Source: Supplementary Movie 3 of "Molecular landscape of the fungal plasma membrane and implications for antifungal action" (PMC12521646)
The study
The authors examine how proteins are organised in the plasma membrane of the yeast Candida glabrata, and test what the antifungal caspofungin and altered sphingolipid synthesis do to the membrane, using cryo-electron tomography, proteomics and mechanical measurements.

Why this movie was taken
It is the untreated wild type (CBS138) example of the micropipette aspiration test; a companion movie shows caspofungin-treated cells. Spheroplasts (cells whose wall was digested by enzymes, typically 5-6 µm across) sit in a sorbitol buffer. A glass micropipette filled with the same buffer (opening stated as 1.5-2 µm) applies suction, raised stepwise every 20-30 s according to the methods. Membrane tension is calculated from the pressure, the pipette and cell radii, and the length of cell drawn into the pipette. Single panel, transmitted light, 60X objective, no fluorescent marker. No clock, pressure readout or scale bar is visible in the frames supplied; the frame rate is missing from the text.

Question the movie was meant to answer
How does the membrane of an untreated wild type spheroplast deform as suction pressure is increased?

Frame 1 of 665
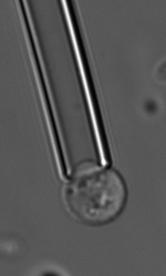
This is a Candida glabrata spheroplast, a yeast cell stripped of the wall that normally carries its turgor load. In an intact cell the stiff glucan-chitin-mannoprotein wall resists that pressure; here sorbitol balances the cytoplasm osmotically, and the plasma membrane, with its underlying cortex and any wall remnants, must bear the mechanical load. That membrane is a lipid bilayer rich in sterols and sphingolipids and crowded with proteins. A bilayer stretches only a few percent in area before it ruptures (PMC8564416), so larger deformation in other cells draws on spare area from folds, invaginations or added membrane; in fission yeast protoplasts, eisosomes disassemble to provide it (PMC9045820). Stepwise suction will probe how far this untreated surface yields as its tension rises.

The cell is already sealed on the pipette and held under some suction, since a smooth cap, shallower than a hemisphere, bulges into the mouth. The body remains round, which indicates an osmotically supported spheroplast under modest load. Along one flank below the rim a second, fainter contour already stands off the main margin: a wall remnant, a slack layer or a focus fringe could look like this. Granular contents, probably vacuole, lipid droplets and other organelles, stay in the body, while the cap looks clear. That could mean that only membrane and fluid cytosol have entered so far, or that the membrane has locally separated from denser cytoplasm; one frame cannot distinguish these.

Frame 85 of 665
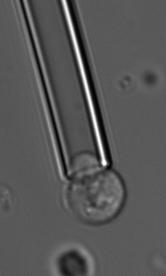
The spheroplast is yielding to suction without rupturing. After a brief hold, its cap advances from a shallow dome to a hemisphere or slightly beyond, roughly doubling its length from the rim, with about half of the gain in the first frames of the movement and slower creep after. That fits a pressure rise followed by viscous relaxation of membrane and cortex, though no pressure readout confirms it. Up to a hemisphere, a growing cap curves more sharply and can balance more suction; beyond it, the membrane must feed a cylinder of roughly fixed curvature, so further advance draws directly on area and volume from the body.

The body shrinks by too little to resolve, as expected for the small volume that has entered. The second contour along the flank persists close to the cell, and a dark granule near it shifts toward the rim, suggesting that this side of the cell is being drawn toward the mouth. The contour could be residual wall or a slack surface layer, although a focus effect could look similar. Granular organelles still stop near the mouth while the smooth cap grows, so mostly fluid cytosol seems to enter; local membrane detachment remains possible.

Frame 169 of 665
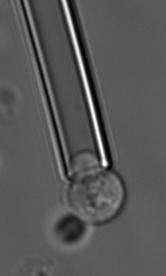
The spheroplast reaches mechanical balance. Its cap, at or slightly past a hemisphere, creeps in by about a tenth of its length over the first two thirds of the interval and then stops, while the body keeps its round outline. The earlier yielding therefore had a slow viscous tail that has now died out, and membrane and cortical tension match the suction. A purely liquid-like cell pulled past its threshold would keep flowing in once the cap passed a hemisphere, so this standstill means either that the pressure is still below that threshold or that elastic resistance has risen as spare area is used. Without a pressure readout, this is probably one hold, but a small, well-resisted change in suction cannot be excluded.

The faint contour along the flank persists without swelling, which favours a wall remnant or slack layer over an expanding bleb, though a focus effect remains possible. Granular organelles keep much the same arrangement outside the mouth, so there is no sign of bulk cytoplasm streaming in. The dark, out-of-focus body now overlapping the cell's edge drifted there and does not visibly dent it.

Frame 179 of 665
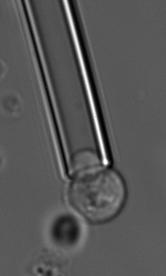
The spheroplast holds its mechanical balance. Measured from the pipette rim, which shifts slightly along with the cell, the cap has not clearly advanced, so membrane and cortical tension still match the suction. This short stretch shows no new yielding, and without a pressure readout it probably falls within one hold. The granular organelles keep their arrangement outside the mouth and the cap stays smooth, so no bulk cytoplasm is being drawn in.

The dark, out-of-focus body, perhaps another cell or debris, drifts away from the flank and uncovers a continuous margin, with no sign of a tear or leak. That margin looks rather straight where the body overlapped it. The passing body's halo could produce this appearance, but a slight real flattening, for instance from stiff wall remnant, cannot be excluded, so the earlier statement that there was no visible dent is less certain. The faint contour along the flank persists without swelling, again favouring a remnant or focus effect over a growing bleb.

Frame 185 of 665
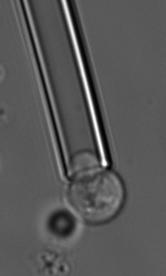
The spheroplast still balances the suction. Measured from the pipette rim, which shifts slightly with the cell, its cap advances by no more than the measurement uncertainty. This short stretch therefore shows no resolved yielding, and probably lies within the same pressure hold. Neither the body's diameter nor the coarse arrangement of its organelles visibly changes, so there is no sign of area or cytoplasm being drawn from the body into the cap.

The out-of-focus body, possibly another cell or debris, returns toward the flank after its earlier retreat and changes focus as it moves. The straight look of the neighbouring margin seems to soften and varies with this body's position, which favours a halo artefact or brief light contact over a fixed flattening by stiff wall remnant, though the overlap prevents certainty. The surface remains continuous, and the faint flank contour has not expanded, so there is still no evidence of a growing bleb or rupture.

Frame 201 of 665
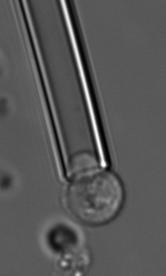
The spheroplast is still holding the suction without resolved yielding. The cap keeps its length relative to the pipette rim, and the body keeps its diameter, so membrane and cortical tension continue to balance the load, most likely within the same pressure hold. Its organelles stay in the body in much the same coarse arrangement, which argues against bulk cytoplasm flowing into the cap.

As the out-of-focus body moves away, the cell's neighbouring margin appears smoothly rounded again. This weakens the earlier idea of a flattening fixed by stiff wall remnant: the straight look was either a halo artefact or a light contact from which the surface recovered elastically. The faint contour can now be followed further along the exposed flank, but its gap from the cell has not clearly widened. That suits a thin residual wall layer or a stable, shallow membrane separation better than a growing bleb, though focus could still contribute.

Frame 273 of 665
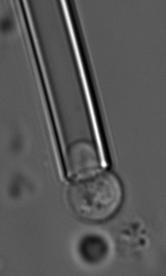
The spheroplast yields again, most likely to a new suction step. Its cap holds still at first, then jumps inward and keeps creeping more slowly, ending about half again as long. That fits an elastic response followed by viscous relaxation of membrane and cortex. The cap is now a short cylinder with a rounded end, so the advance draws on material from the body, which is slightly smaller. At constant volume this shape needs more total surface, probably from slight bilayer stretching plus unfolding of membrane reserves, which are not resolved here. The slowing creep argues against free, liquid-like flow.

The flank contour retreats toward the rim and is nearly lost as the cap advances. This weakens my reading of a stable remnant: a loose layer or shallow membrane separation may have been pulled taut, though focus could also hide it. Faint texture appears in the cap, perhaps cytoplasm entering, while coarse organelles stay outside. The surface remains continuous, without rupture.

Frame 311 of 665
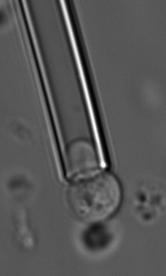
The spheroplast is still yielding, but only by slow creep. Its cap lengthens by about a further 6% from the rim, at a steadily falling rate and with no new jump, while the body's diameter does not measurably change. Because the cap is past a hemisphere, its end can no longer balance more suction by curving more sharply. A surface of constant tension would probably keep flowing in without slowing, so the deceleration suggests that tension is rising as reserves unfold and the bilayer and cortex stretch. Friction or adhesion against the glass could also slow the cap, and the pressure is unknown. The earlier hold, in contrast, ended in a true standstill.

The coarse organelles hold their places outside the mouth, and the cap's faint texture persists without filling in, so no bulk flow of cytoplasm is resolved. In contrast, granules in the neighbouring cluster keep rearranging, possibly because they are the loosely held contents of a damaged cell, although tumbling could explain this too. The drifting dark body finally overlaps the spheroplast's lower pole and hides that margin; elsewhere the surface looks continuous.

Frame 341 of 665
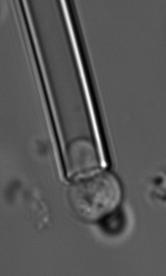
The spheroplast comes close to balance against the suction. Its cap gains only about 2% from the rim, at about a third of the previous creep rate, and the body keeps its diameter, so very little membrane area or volume is now passing into the pipette. The continued deceleration fits elastic resistance building up, or friction against the glass, better than free liquid-like flow, although pressure is unknown. The coarse organelles hold nearly the same arrangement outside the mouth, consistent with the body's contents staying put.

The dark body, possibly a rounded cell, lingers below the lower pole, then moves up the flank late in the interval. The pole it leaves is continuous, with no sign of a tear or leak. The margin now looks straight where the body overlaps it, at a different site from before. This again argues against a fixed wall remnant as the cause. A halo could produce the appearance, as could gentle contact denting a soft surface; overlap alone cannot establish adhesion.

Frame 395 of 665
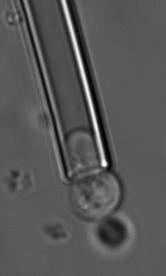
The spheroplast yields again, probably to another suction step. Its cap advances most at the start of the interval, then creeps more slowly, ending about a quarter longer from the rim. The previous plateau was therefore a balance at that load, not a final elastic limit, and any friction with the glass was not enough to pin the cap. Because this lengthens a cylinder, the cell must supply more surface, probably by unfolding membrane reserves along with slight bilayer stretching; the body looks only marginally smaller.

Granular material now appears just inside the mouth and persists there, the clearest sign so far that structured cytoplasm, not only fluid cytosol, is entering the cap. Most coarse organelles remain in the body, so bulk flow stays limited.

As the dark body moves away, the cell's straightened margin becomes round again, so halo or a reversible elastic dent remains likelier than fixed deformation. The visible surface stays continuous, without rupture.

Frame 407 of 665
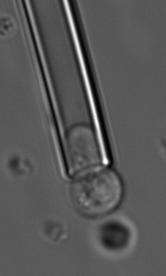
The spheroplast begins to yield again, most likely to a new suction step. Its cap creeps only slightly for most of this short interval, then gains about 5% of its length within the last few frames, once the joint shift of pipette and cell is removed. The final advance is several times faster than the preceding creep, which had been slowing, so continued relaxation does not explain it; a pressure change does so best, although delayed slip of the membrane along the glass could look the same.

Granules remain in the part of the cap near the mouth and move further in with this advance, supporting entry of structured cytoplasm, while the coarse organelles in the body keep their arrangement. The body does not measurably shrink.

The dark body separates from the lower pole, leaving a round, continuous margin. That argues against lasting adhesion to the cell and again shows no tear or leak.

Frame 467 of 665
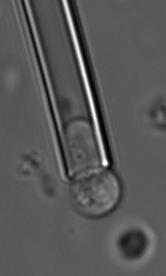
The spheroplast yields again, supporting the earlier suggestion that a new suction step was beginning. Its cap gains about half of the new length early, then creeps ever more slowly, ending roughly 15-25% longer from the rim. This again fits a quick elastic response followed by viscous relaxation, and the slowing argues against free flow, although pressure is unknown.

A distinct granule, perhaps a lipid droplet or small vacuole, moves inward from near the mouth by about as much as the cap tip advances. Cytoplasm there is therefore probably carried in as a coherent plug behind the membrane, not merely replaced by clear cytosol. The body shrinks slightly, consistent with volume passing into the cap, while most coarse organelles stay behind.

The dark body briefly overlaps the lower pole again, then leaves a round margin, so no lasting adhesion is evident. A blurred dark spot appears ahead of the cap; it could be debris or shed material, but the cap's outline remains continuous, with no visible rupture.

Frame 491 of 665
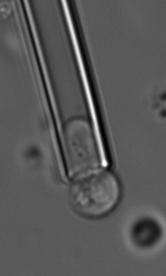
The spheroplast now yields only by slow creep. Measured from the rim, its cap gains roughly 3%, with no new jump, and the body keeps its diameter within measurement uncertainty. Membrane and cortical tension therefore nearly match the load, but the slow rate has not fallen further since the end of the last advance, so full balance has not been reached; pressure and glass friction remain unknown.

The entrained cytoplasm barely advances. Its granules stay in the half of the cap nearer the mouth, and a second one becomes clearer deeper in. Small shifts or focus changes could reveal it, so it does not prove further inflow. Coarse organelles keep their arrangement in the body.

The blurred spot ahead of the cap drifts toward the glass wall and fades while the cap stays smooth and closed. Drifting debris, possibly outside the pipette's focal plane, now seems likelier than material shed by the cell. Small debris passes the flank near the rim and the dark body moves away, neither leaving a visible dent or tear.

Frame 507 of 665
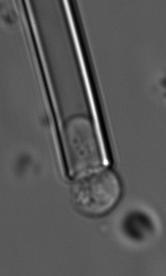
The spheroplast keeps creeping into the pipette, very slowly. Its cap gains a little over 1% from the rim once the small joint shift of pipette and cell is removed, at about the same rate as in the previous interval, and the body's diameter does not measurably change. The surface carries this load almost without yielding, yet not in a complete standstill like the first hold; the contributions of membrane tension, cortex and glass friction remain inseparable. Treating the cell as a sphere feeding a cylinder, its visible surface is now roughly 15-25% larger than at the start. Pure bilayer membranes rupture at strains of about 2-4% (PMC8564416), so most of this area has probably come from unfolded reserves and not from stretching.

The cap's granules nearly hold their distances from the rim and from one another. The entrained cytoplasm is therefore not visibly mixing, which supports the earlier picture of a coherent plug that moves with the cap. Coarse organelles stay in the body.

The dark body drifts back toward the lower pole without denting it, and its changing internal pattern suggests tumbling or refocusing. A faint speck near that pole probably drifted in from the medium, since a similar one was approaching earlier; the margin beside it remains continuous, giving no evidence of leakage.

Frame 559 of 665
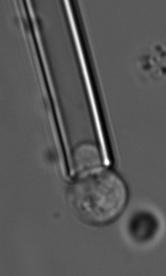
The spheroplast recoils, most likely because suction has been lowered. Its cap keeps its length for the first half of the interval, then shortens by about a third within a few frames and more slowly afterwards, ending near half its former length. Much of the deformation was therefore stored elastically, with viscous drag slowing the remainder, and glass adhesion was too weak to pin the membrane. The remaining cap could reflect residual suction, incomplete relaxation or permanent deformation.

The body widens by roughly a tenth as volume returns, and its outline stays continuous with granules retained inside, which argues against rupture. Slight osmotic swelling cannot be excluded. The cap's granules retreat toward the mouth and its lumen clears, so entrained cytoplasm leaves with the retracting membrane, while organelles in the body rearrange. Surplus membrane presumably refolds into reserves too small to see. A faint contour seems to return along the flank below the rim, favouring a loose layer that slackens on unloading, though focus could contribute.

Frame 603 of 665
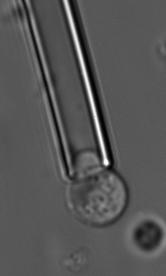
The spheroplast goes on with the same recoil. Its cap shortens smoothly and ever more slowly, ending about a quarter shorter, with no pause and no second jump. This is the slow tail of the release that began in the last interval, as expected when membrane and cortical tension pull the cell round against viscous drag, and it needs no further drop in suction. At least part of the deformation left after the fast recoil was therefore recoverable, which makes incomplete relaxation, with or without residual suction, a better explanation than permanent deformation. The cap is now a short dome about as long as it was in the first hold, and its steady retreat is further evidence against strong adhesion to the glass.

The body widens at most slightly, consistent with the small volume returning, and its outline stays continuous, while its granules look sharper and more spread out. The faint contour becomes clear again along the flank, standing off about as far as before the large deformations, so it is present at low load and lost at high load; a slack outer layer that tightens under suction would do this. A blurred dark patch appears over the flank by the mouth after a similar blur drifted just outside the rim. Its shape changes from frame to frame, so overlying debris is likelier than a vacuole. Another dark smudge lies beside the cap's shoulder within the mouth and makes the dome's edge there hard to judge.

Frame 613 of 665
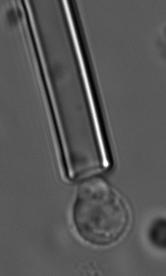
The spheroplast has come free of the pipette, probably because suction fell to zero or turned slightly outward. Its cap is almost at the end of its slow recoil for most of the interval, then leaves the mouth abruptly, which slow relaxation alone would not do. The released cell is pear-shaped, keeping a blunt knob about as large as the former cap and facing the opening. The knob is seen so soon after release that viscous drag has had little time to let it round up; its presence does not yet tell slow recovery from plastic rearrangement of membrane, cortex or wall remnant.

Granules now occupy the knob, which had looked clear, suggesting that cytoplasm has moved into it. However, the whole cell changes contrast as it is released, from a dark rim to a bright halo, so it has left the focal plane, and focus or rotation may be revealing granules that were there already. The outline remains continuous and the contents are retained, with no visible rupture. A contour parallels much of the body's margin; the same defocus explains it at least as well as a loosened wall layer. A smudge remains just inside the mouth. It already lay beside the cap before release, so it is probably debris and not membrane left behind.

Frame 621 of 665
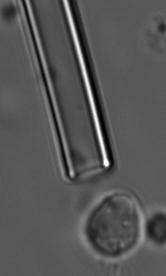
The freed spheroplast is rounding up, now that no suction opposes the tension of its membrane and cortex. The blunt knob broadens into a tapered shoulder within the first few frames and then blends further into the body, leaving an egg-shaped cell. This fits viscoelastic recovery, with surface tension and cortical elasticity driving cytoplasm back against viscous drag, and it makes the permanent deformation I considered in the last note less likely. The cell also drifts away from the mouth and its granule pattern changes, so rotation of the knob out of view or a focus shift could account for part of the rounding.

The margin stays continuous and the contents granular, with no visible rupture. The contour around the body has thickened into a broad halo, favouring defocus over a loosened wall, although a separate arc near the former knob could still be a slack layer. The smudge remains inside the mouth after the cell leaves, so it is not attached to the cell; it could be debris or residue on the glass. The flank facing the dark body looks straight again, as in earlier overlaps.

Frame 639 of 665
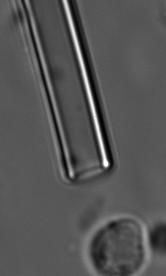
The freed spheroplast is completing its recovery, slowly now after the rapid early rounding. The end that had been inside the pipette is still tapered at first, with a slight shoulder where it joins the body. It then broadens and smooths until the visible outline is nearly round, as expected if membrane and cortical tension work against viscous drag. That further weakens the case for lasting deformation, although granules shift and fade, so rotation or refocusing could contribute. The far pole reaches the edge of the field, preventing a full length measurement.

The outer arc near the former knob becomes much less distinct, which favours a focus fringe or a relaxing slack layer over a stable wall shell. A faint elongated smudge accompanies the cell as it drifts away; it could be shed wall material or unrelated debris. The visible margin stays continuous and granules remain inside, so no rupture is evident. The flank facing the dark body stays straight, again consistent with halo or gentle contact.

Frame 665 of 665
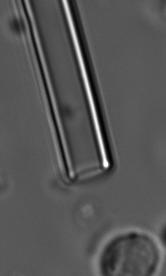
The freed spheroplast ends the movie rounded and apparently intact. Its visible margin becomes a smooth arc, with no trace of the knob or shoulder, and its granules stay inside. A dark granule shifts along the margin, so the cell is probably rotating, and part of the rounding may still be a change of view; the far pole lies outside the field. The flank facing the dark body remains straight, then rounds as that body separates, again fitting a halo or a reversible dent.

Fluid now probably leaves the pipette: one speck in the lumen moves steadily toward the mouth, and a pale one seems to pass out of it. Slight outward pressure therefore likely helped release the cell and push it away. The smudge inside the mouth disappears, making firmly bound membrane residue less likely.

Across the movie, this untreated surface yielded stepwise under presumed suction increases and largely recovered without visible rupture, though pressure and tension cannot be read here.

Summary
Without its wall, this yeast spheroplast resists suction with its plasma membrane, underlying cortex and any wall remnants, while sorbitol supports it osmotically. It starts with a shallow cap in the pipette (frame 1), which grows to a hemisphere or slightly beyond by frame 85, creeps on a little until about frame 140 and then stands still through frame 201. It yields again abruptly by frames 273, 395 and 467, probably at new suction steps. Each quick advance slows into creep, as expected when elastic and viscous resistance act together; the first hold ends in a true standstill, whereas in the later holds the cap keeps creeping slowly. The cap becomes a cylinder as the body supplies area and volume, and granular cytoplasm follows it in. After very slow creep through frame 507, the cap recoils once, most likely because suction fell: it loses about a third of its length within a few frames (by frame 559), then shortens smoothly and ever more slowly through frame 603. The cell leaves the mouth abruptly by frame 613, pear-shaped, and rounds up through frame 665 with its visible outline continuous and granules retained. Particles leaving the pipette at the end suggest that slight outward pressure helped release it. Frame rate is unknown, so durations cannot be given.

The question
The movie answers this partly. The untreated spheroplast surface deforms in steps: a dome (frames 1-201) lengthens into a smooth, closed cylinder (frames 273-507), with the body narrowing by about 8%. Each advance decelerates, so neither free flow nor rupture is seen at the loads reached. By a sphere-and-cylinder estimate, the visible surface grows by roughly 15-25%, far more than the 2-4% strain at which pure bilayer membranes rupture (PMC8564416), so membrane reserves were probably drawn on; in fission yeast protoplasts, disassembling eisosomes provide such a reserve (PMC9045820). Fast recoil with a slow tail (frames 559-603), then rounding after release (frames 613-665), shows that most deformation was recoverable, although rotation and focus may exaggerate the final rounding. Pressure is not displayed, so the link between each step and suction is inferred, and tension or stiffness cannot be calculated. One cell also cannot represent the wild type or establish a caspofungin effect.

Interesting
First, the recoil has a fast part and a slow tail, and the released cell briefly keeps a knob, then rounds. Viscoelastic recovery of membrane and cortex could explain both; I am moderately confident, since rotation and a focus change contribute to the final rounding. Timed release with a membrane dye, with and without latrunculin to depolymerise actin, would test the cortex's role.

Second, granules advance with the cap tip (frame 467), nearly halt when it slows to creep (frame 507) and leave its lumen on unloading (frame 559). Cytoplasm may move as a coherent plug. I am fairly confident of the motion, less of the cause; tracking labelled lipid droplets, vacuoles and cytosolic particles during suction would test it.

Third, a contour along the flank stands off the cell from frame 1 through frame 201, nearly vanishes when the cap jumps forward (by frame 273) and is clear again after unloading (frame 603). It may be a residual wall layer or slack membrane that tightens under load. Its loss coincides with a step, which favours a mechanical cause, but confidence is only moderate because focus could mimic it. Calcofluor white with a membrane dye, imaged in focal stacks, would distinguish these.

